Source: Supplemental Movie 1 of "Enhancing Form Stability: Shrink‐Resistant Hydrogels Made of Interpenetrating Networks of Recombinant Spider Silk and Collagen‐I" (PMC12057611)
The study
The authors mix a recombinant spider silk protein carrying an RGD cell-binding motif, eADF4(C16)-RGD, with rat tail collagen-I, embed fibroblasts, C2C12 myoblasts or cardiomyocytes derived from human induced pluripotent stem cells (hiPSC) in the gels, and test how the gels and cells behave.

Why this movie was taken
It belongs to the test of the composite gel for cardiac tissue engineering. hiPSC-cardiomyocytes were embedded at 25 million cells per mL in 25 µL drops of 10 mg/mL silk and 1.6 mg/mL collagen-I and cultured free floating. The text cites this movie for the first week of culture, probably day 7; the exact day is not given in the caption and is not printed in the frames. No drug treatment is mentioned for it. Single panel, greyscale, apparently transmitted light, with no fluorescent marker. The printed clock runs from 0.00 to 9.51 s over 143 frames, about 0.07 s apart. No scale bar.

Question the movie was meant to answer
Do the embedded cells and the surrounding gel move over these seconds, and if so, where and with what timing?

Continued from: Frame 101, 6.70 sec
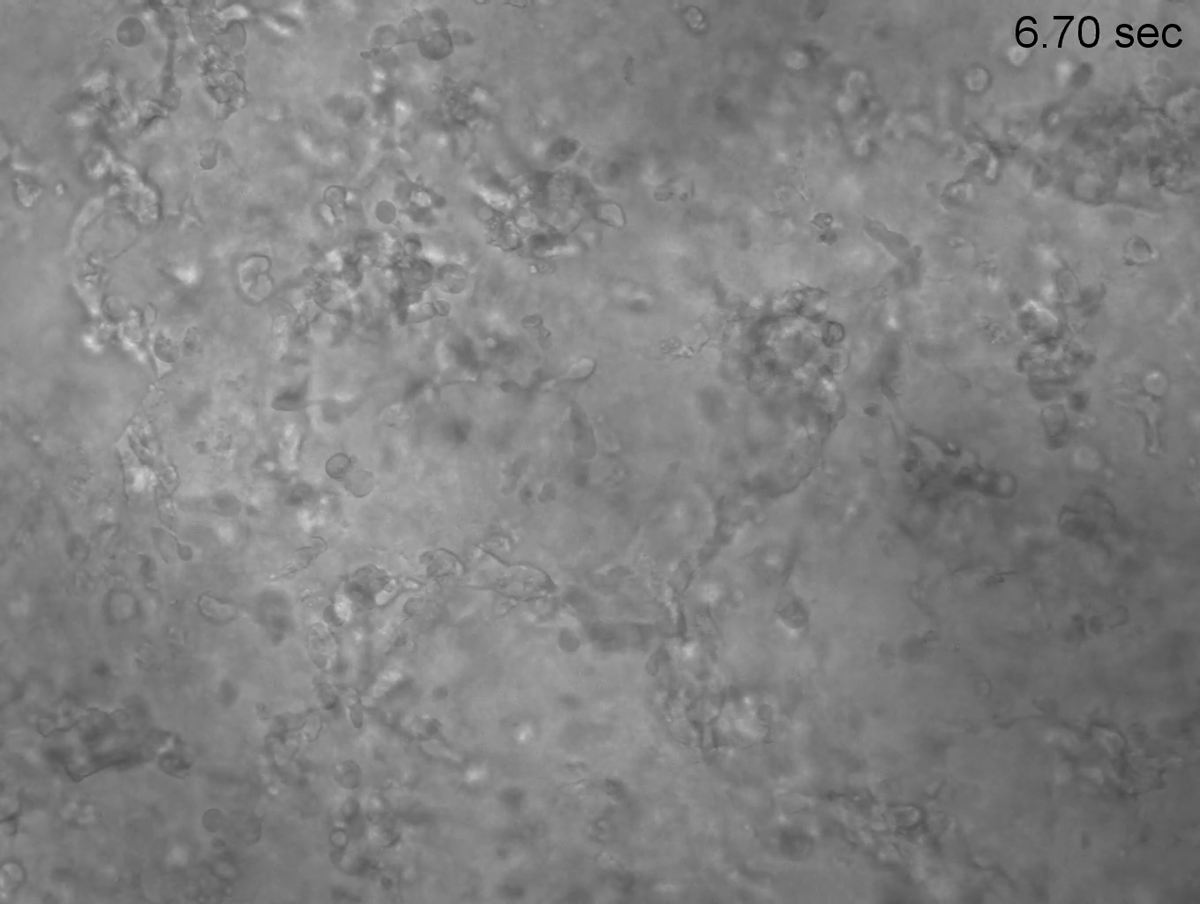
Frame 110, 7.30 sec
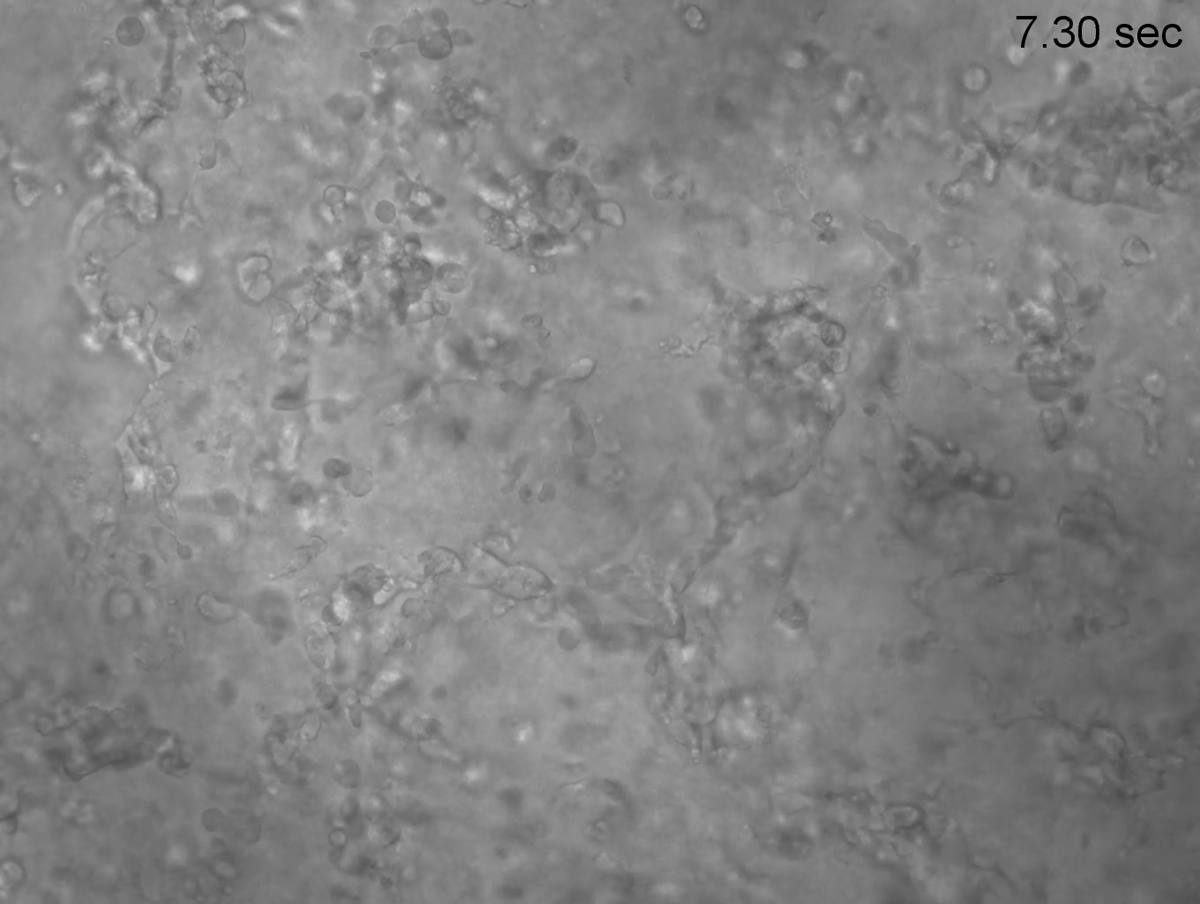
The contraction peaks at about 6.95 s and the gel is already halfway through its recoil by 7.30 s. At the peak the strand is almost 3% shorter than at rest; by 7.30 s it has recovered most of that length. The round cluster slides back from the strand's foot, the far-left clusters return as well, and the isolated cells beyond the cluster slip back toward it as part of the same recoil. The touching pair lags once more: its upper cell turns into a darker, compact body at about 6.9 to 7.1 s and still looks so at 7.30 s, which could be mistaken for a sustained contraction.

This peak comes about 2.3 s after the last, with nearly the same amplitude and direction in each part of the field. That repeatability suggests the same cells are exciting and pulling each time. Calcium is probably falling quickly once shortening is complete, letting cross-bridges detach, while adhesions still transmit the remaining load to the silk-collagen network.

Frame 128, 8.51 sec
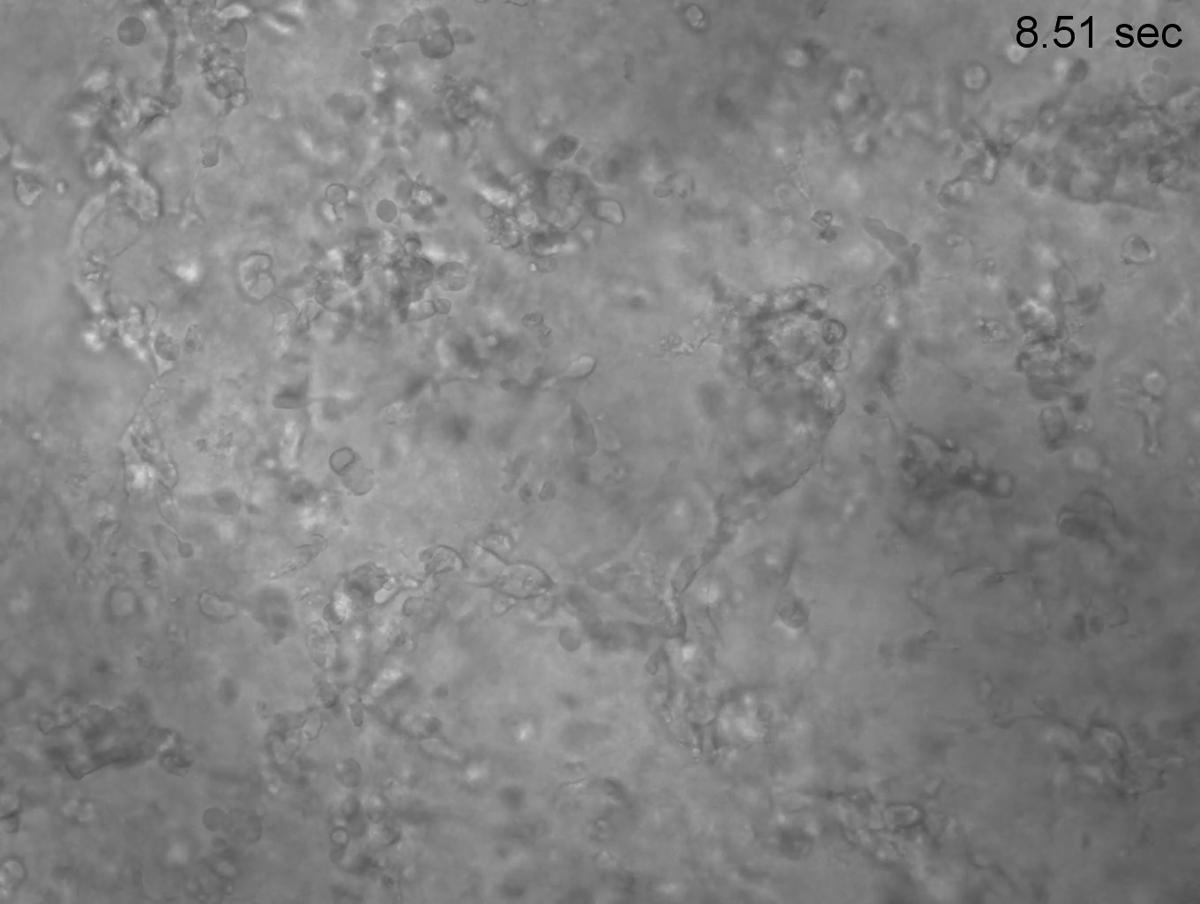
The gel completes its recoil slowly and settles as cardiomyocytes enter diastole. The fast phase is over by about 7.5 s, when the strand is back to within 1% of its resting length and the field keeps about 40% of its peak displacement; the rest fades over the next second. In the touching pair, the upper cell becomes compact and rounder by 7.50 s, is half-dark by 7.71 s, and regains most of its rim by about 8.0 s. It then changes little to 8.51 s, closely matching its previous resting appearance.

This fourth recovery follows the last by about 2.3 s, so the rhythm persists with little variation. After active shortening ends, calcium clearance and the elastic, viscous silk-collagen network probably return the cells to rest.

During the recoil, far-left cells come back toward the round cluster, having been carried away from it in the pull. They move almost as a block, so they may be dragged by tissue outside the field, while the spacing changes lie mainly around the strand.

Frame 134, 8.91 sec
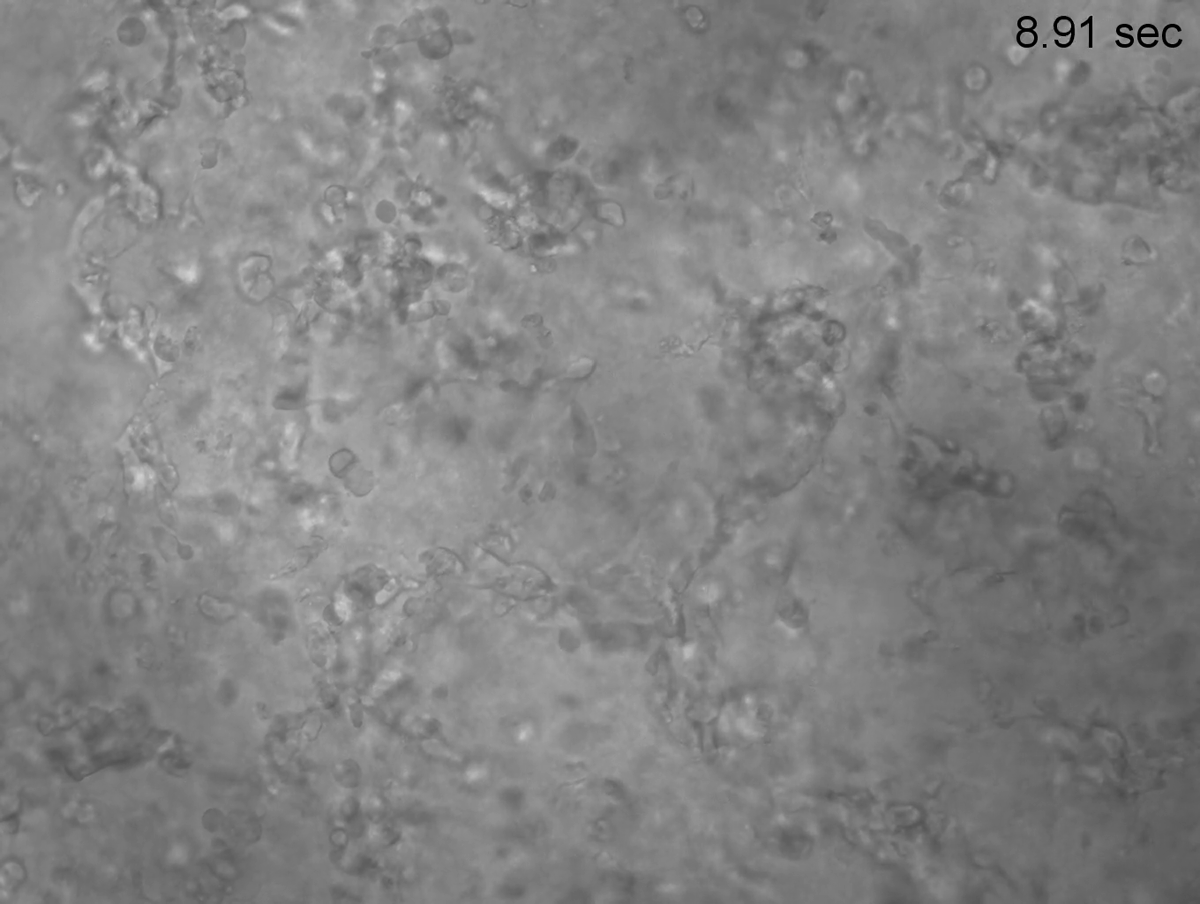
The cardiomyocytes rest for most of this interval and then begin a fourth contraction. The bent strand, the round cluster, the far-left clusters and the chain of cells joining the strand's foot hold position until about 8.78 s. By 8.91 s the whole field has covered about a third of its pull, with the round cluster moving furthest toward the strand's foot and the strand just starting to shorten. The touching pair slides with the rest, but its upper cell is still round and clearly rimmed, so its change through depth has not yet started.

This pull follows the last by about 2.3 s. The three intervals between pulls, roughly 2.4, 2.3 and 2.3 s, support regular beating near 25 per minute. Slow spontaneous depolarisation in immature, pacemaker-like cells probably sets that spacing by triggering each calcium release.

Distant structures start within about one video frame of each other in every pull. Electrical coupling would do this, and so would direct mechanical dragging through the gel.

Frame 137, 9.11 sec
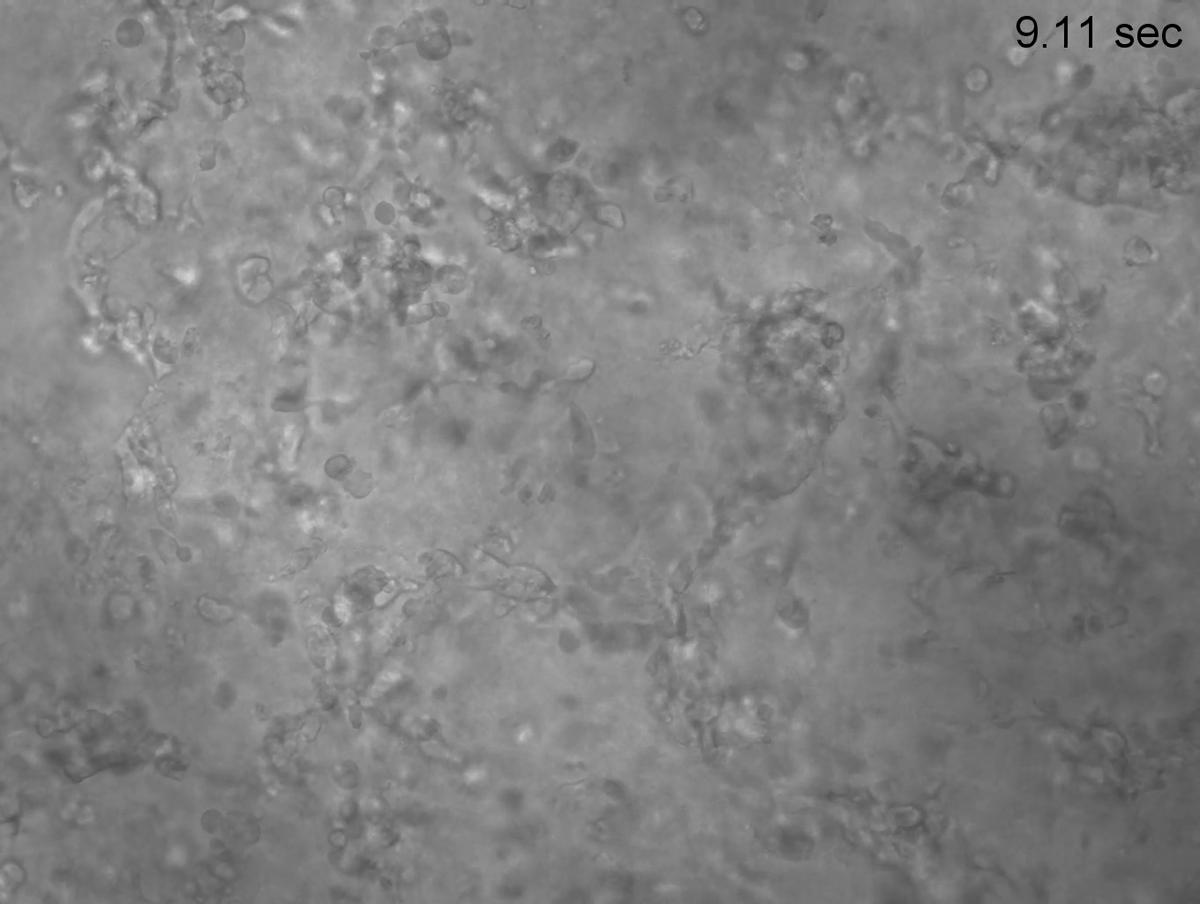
The contraction that began near 8.8 s builds quickly and is close to its peak by 9.11 s. The round cluster and upper strand slide toward the strand's foot, the far-left clusters travel in much the same direction, and the dark clump moves away from the round cluster. The strand shortens clearly as in the earlier pulls, while the tissue just above it is stretched. These spacing changes fit local strain rather than refocusing or drift. The touching pair still lags: its upper cell remains round at 9.11 s, with a fading rim and a slight sideways shift, and its lower partner is clearly recognisable.

Sarcomeres are probably approaching full shortening as calcium stays high, with adhesions loading the silk-collagen network. The strand's repeated shortening makes it a plausible pulling element, but it could be squeezed between moving and anchored tissue. In earlier beats recoil began about 0.4 s after onset, so this contraction should start to relax at about 9.2 to 9.3 s.

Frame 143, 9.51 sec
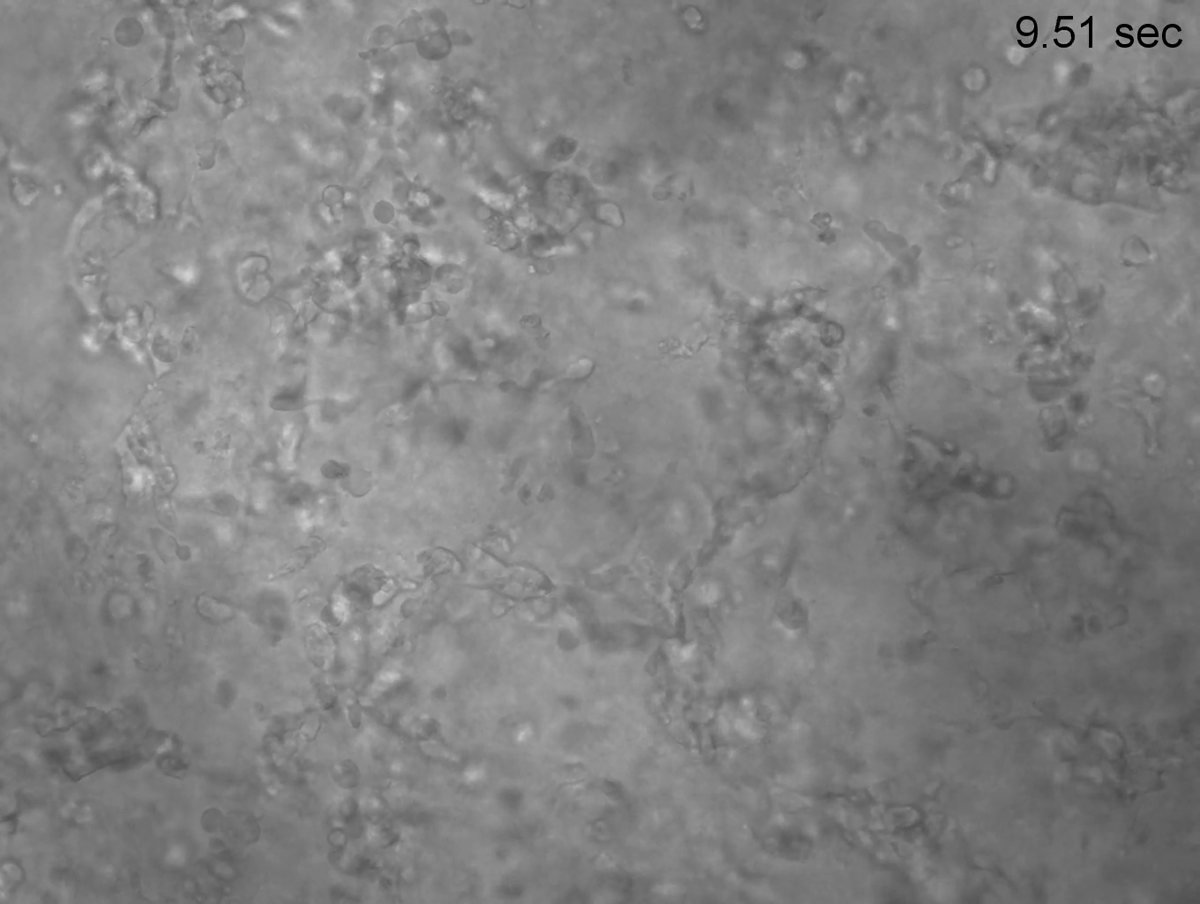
The contraction peaks at about 9.25 s, and the recording ends as the gel begins to relax. By 9.51 s the field has recovered about 30% of its displacement and the strand about a third of its lost length, much as at 0.00 s. The isolated cells beyond the round cluster slip back toward it as part of this recoil, and the far-left clusters have begun to return as well. The touching pair, which lags in every beat, is still in its dark, compact and irregular form. Calcium is probably already falling.

Across the movie the whole field is pulled four times, at intervals of 2.3 to 2.4 s, and returns to nearly the same place before each new pull. This is best explained by spontaneous beating near 25 per minute in an elastic gel. The strand shortens by almost 3% in every beat while tissue above it stretches, so it may be actively contracting or passively squeezed. Whether gap junctions or the matrix alone link distant cells is unresolved; calcium or voltage imaging would help separate these.

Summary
The hiPSC-cardiomyocytes beat rhythmically, most probably spontaneously, and carry the silk-collagen gel around them. In other cultures, each action potential raises calcium and shortens sarcomeres, then calcium removal lets them relax; here, adhesions to RGD silk or collagen probably pass that force into the gel. The movie opens just after the peak of one beat and shows its relaxation, which is nearly complete by about 1.5 s. Four pulls then begin near 1.75, 4.2, 6.5 and 8.8 s and peak near 2.15, 4.6, 6.95 and 9.25 s. Each builds over about 0.4 s and turns straight into relaxation, with no measurable hold. Half of the displacement is lost within about 0.4 s of the peak, and the rest over roughly another second. The recording ends as the fourth relaxation begins. Most of the field slides by about a tenth of a rounded cell's width, and the round cluster by nearly a fifth, with added movement through depth. The bent strand shortens by almost 3% in each beat and lengthens again, while tissue just above it stretches. Cells return to nearly the same resting places, so the gel recoils largely elastically over these beats.

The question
Yes: embedded cells move repeatedly over the whole field, and the gel almost certainly moves with them, although it carries no markers of its own. Pulls are 2.3 to 2.4 s apart, about 25 per minute. Left-hand clusters travel nearly as a block; spacing changes are concentrated around the strand, where tissue converges on its lower half. Distant regions start within about one video frame of each other. The touching pair also turns dark and compact in every beat, but later than the sideways pull, so its appearance alone suggests a hold that the tissue does not show. Local shortening and stretching, repeated in every beat, rule out settling or simple refocusing. Where force originates, how large it is, and whether distant cells are electrically coupled remain unanswered.

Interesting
1. Relaxation has two phases: the strand regains its length within about 0.4 s, while the wider field takes about a second more and, in one beat, pauses partway. Single hiPSC-cardiomyocytes relax in about 0.2 to 0.6 s, with almost no time held contracted (PMC3984432), so gel viscosity may cause the slow tail. Cooling could add to it, since it slows beating and lengthens relaxation in hydrogel-embedded hiPSC-cardiomyocyte clusters (PMC10643565). I am fairly sure of the two phases, but not their cause. Imaging calcium with embedded beads at controlled temperature, and varying silk content, would separate these.

2. The field follows one rhythm. On coatings of the same silk, rat cardiomyocyte clusters that adjoin can beat together while distant ones do not (PMC7260369), so shared timing is not automatic. It could mean gap-junction coupling here, or one contracting group dragging passive neighbours. I am sure of the shared timing and unsure of the mechanism. Calcium or voltage imaging before and after gap-junction block, and then with contraction blocked by blebbistatin, would test both.

3. The bent strand shortens with each beat, whereas the left-hand clusters and the touching pair are mostly carried along. The strand may be a contracting chain of cardiomyocytes, or may be squeezed between moving and anchored tissue. My confidence that it pulls is low to moderate. Volumetric calcium imaging, followed by troponin T and viability staining of the same cells, would tell.

